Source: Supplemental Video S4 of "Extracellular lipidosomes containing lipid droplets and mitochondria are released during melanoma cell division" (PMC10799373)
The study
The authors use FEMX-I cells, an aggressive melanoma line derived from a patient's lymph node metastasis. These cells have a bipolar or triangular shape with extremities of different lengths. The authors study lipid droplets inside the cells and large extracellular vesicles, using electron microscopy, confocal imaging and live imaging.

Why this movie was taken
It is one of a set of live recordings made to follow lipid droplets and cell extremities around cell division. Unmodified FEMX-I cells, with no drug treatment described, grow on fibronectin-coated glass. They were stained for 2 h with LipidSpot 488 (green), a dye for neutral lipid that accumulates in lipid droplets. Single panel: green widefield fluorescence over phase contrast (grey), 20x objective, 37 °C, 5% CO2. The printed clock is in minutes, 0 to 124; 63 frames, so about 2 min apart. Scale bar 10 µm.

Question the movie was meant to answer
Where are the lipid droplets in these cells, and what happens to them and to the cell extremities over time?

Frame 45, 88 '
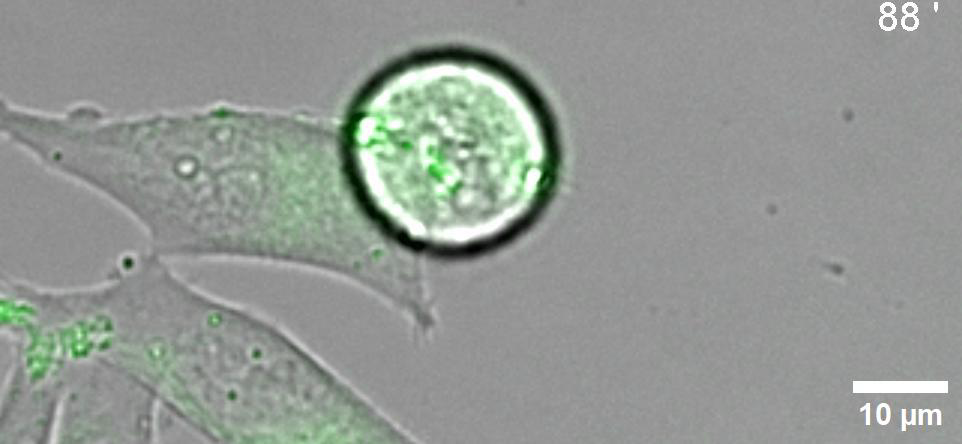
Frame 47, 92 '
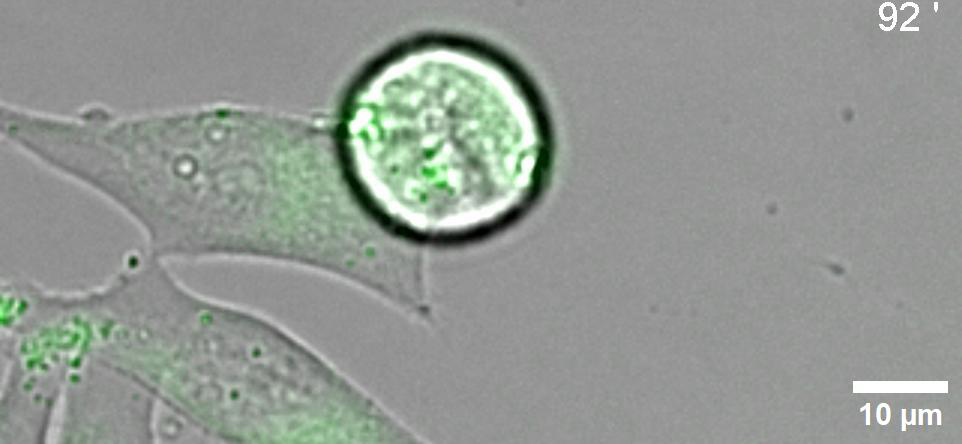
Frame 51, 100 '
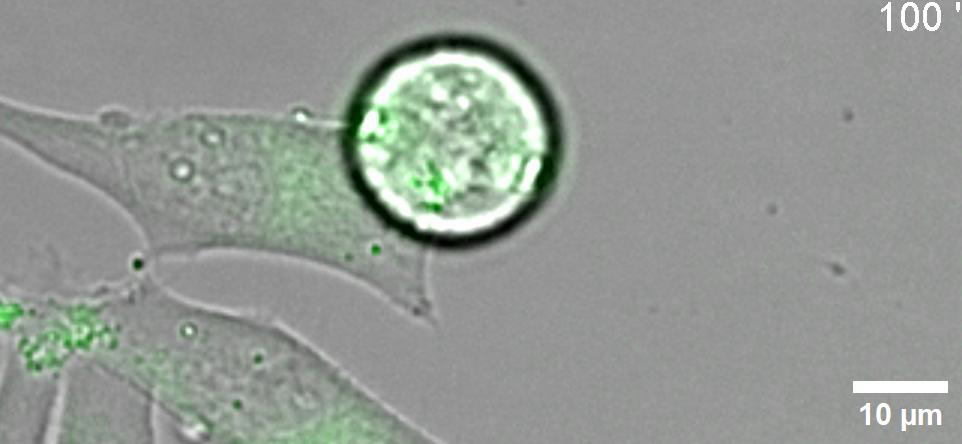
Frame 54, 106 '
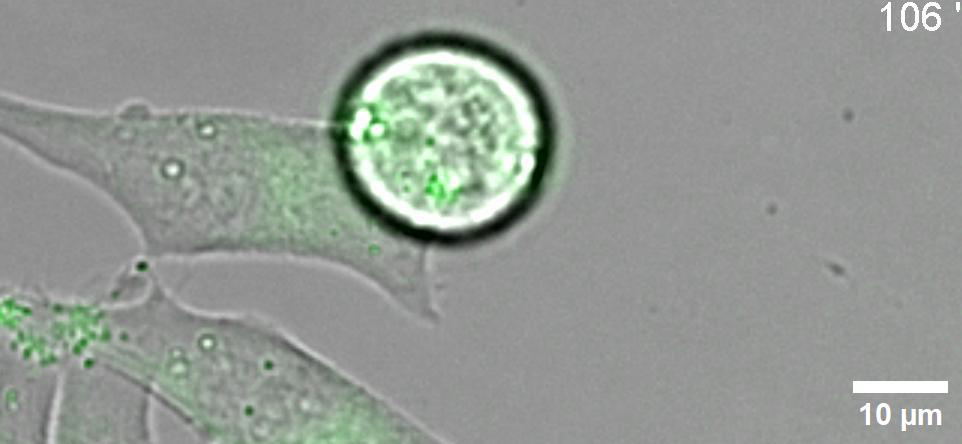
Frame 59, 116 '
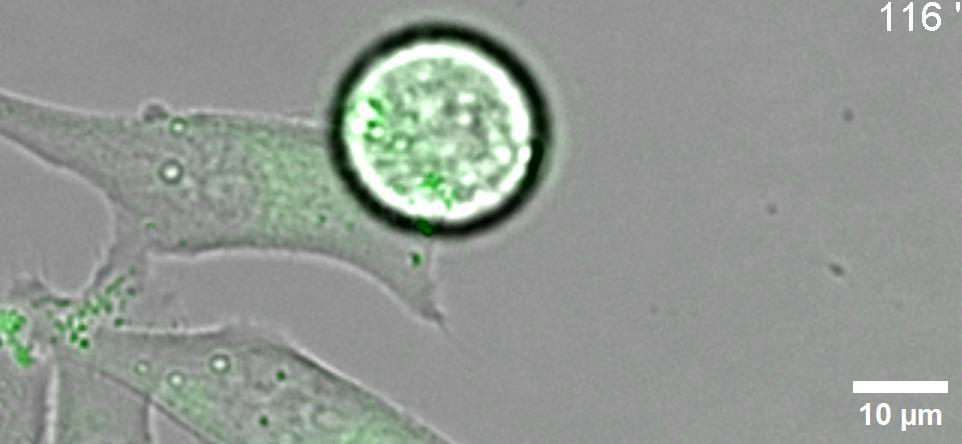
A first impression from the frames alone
The stores from two opposite processes end up on opposite sides of the apparent chromosome separation. Seen: after retrieval the two stores remain at nearly opposite edges. At 124 min one lies beside one bright band and the other near the opposite edge, with the midzone between them. The elongation axis is only roughly aligned with the line joining them. Established: in other adherent cells, retraction fibres and interphase adhesion geometry can orient the spindle. Inference: a bipolar cell that keeps lipid at its two tips and divides roughly along its old long axis could give each daughter one tip store, while the central cluster is divided separately. The notes stress unequal lipid and miss this possible one-store-each arrangement.

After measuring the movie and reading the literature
Retracted fat stores stayed apart in two cells
In two of three filmed dividing melanoma cells, the fat stores pulled in from two roughly opposite arms stayed on opposite sides of the rounded cell until chromosome separation; in the third, one store was shed and the other dispersed.

What could not be tested comes first. The main movie stops at early anaphase, before a furrow, so it cannot show which daughter gets which store. No movie traces single droplets, and the cause of retention is untested.

A FEMX-I cell entering mitosis pulls in long processes whose tips hold lipid droplets. The first reader proposed that stores from two opposite processes end on opposite sides of the separating chromosomes. That observation holds. The left store peaks at 160-175° in every sampled frame; the right store, seen entering at frames 44-45, peaks near 345-350° early and at the end, but is close to background in frames 57-61. At 124 min they lie at 165° and 344°, in opposite halves, with the long axis at 27°: about 40° off the division axis.

The interpretation must be narrowed. Two points 179° apart are separated by 99.4% of random central planes, so the split does not show that the spindle follows the old processes. Axis offsets in three movies give P=0.057, not significant. Nor is the central cluster evenly divided at 124 min: it lies in the left store's half, with 685 strong green pixels there and none in the other half.

What remains is that stores stayed apart in 2 of 3 cells. In S3 both held position, at 300-330° and 120-140°, for about 42 minutes, although their peaks faded by half. That cell divided along nearly the same line, and the lower-right daughter had two to three times the mean green, in line with its larger store; cytoplasmic dye is included, so a store in the other daughter is not proven. S5 goes against: one process was shed, the retrieved store dispersed, and half-means were equal by frame 34. S1, S2 and S6 gave no readable test on sampled frames.

The source paper reports reabsorption, and its Fig. 4A prints stills of the S3 cell, but the passages and Figs 3-4 seen do not discuss inheritance. Supplementary images were not viewed. The nearest paper opened found that polarised VEGFR-2 vesicles are mixed and shared equally when endothelial cells round. Retraction sites as spindle cues are known in HeLa cells.

My conclusion: probable positional retention in two cells, a small new case of shape-dependent organelle positioning. A decisive test would photoconvert one store and follow it through cytokinesis in many bipolar and triangular cells. Stores less than 120° apart are the informative ones, because geometry alone often leaves both on one side.

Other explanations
(a) Spindle alignment to former processes delivers one store to each daughter: offsets about 40° (S4), 10-20° from the store axis (S3), under 10° from the process axis in S5 (read; axis 24-29°). Three such offsets give P=0.057 under random in-plane orientation: not significant, and not needed for the split. Likelihood as the cause 0.15, though published work makes some alignment likely. (b) Active tether or equal partition of lipid: contents are unequal and S5 disperses; 0.05. (c) Optical effect: the halo saturates at the rim and the right store is faint; both maxima survive masking and S3, itself defocused, repeats them; 0.2. (d) Central cluster divided separately: not supported in projection at 124 min; its final fate is unseen.

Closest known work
Nearest opened paper: PMC7619237 (keyword passages). In endothelial cells that round, front-rear polarised VEGFR-2 vesicles are mixed and shared equally; if rounding is perturbed, polarity is kept and sharing is unequal. Same: interphase polarity and organelle inheritance. Different: lipid droplets, and in 2 of 3 cells stores stayed apart although the cell rounded. PMC4910015 (opened, keyword passages): edge retraction predicts the HeLa spindle axis, with caveolin-1 at retracted cortex; no lipid stores. PMC7521479 and PMC7614879 (not opened, abstract openings only): spindles follow the interphase axis; oncogenic Ras severs retraction fibres that guide spindles. PMC10799373 (source, opened): reabsorption, not inheritance. Left as new: positional retention of retracted lipid stores in 2 rounded cells. Searches returned no paper on this, but matched titles and abstracts only.

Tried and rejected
Right store as pure halo artefact: not the leading view, since it survives masking and its entry is seen. Spindle alignment as the reason for the split: unnecessary. S5 local-contrast counts (NE vs SW half) went both ways: 379/285 at frame 34, 420/262 at 40, 351/354 at 46, 256/453 at 50; the script then failed, so no value for frames 52-53. S1 rounding cells: no readable anaphase. S2 and S6: dividing cells at the frame edge or hidden by halo.

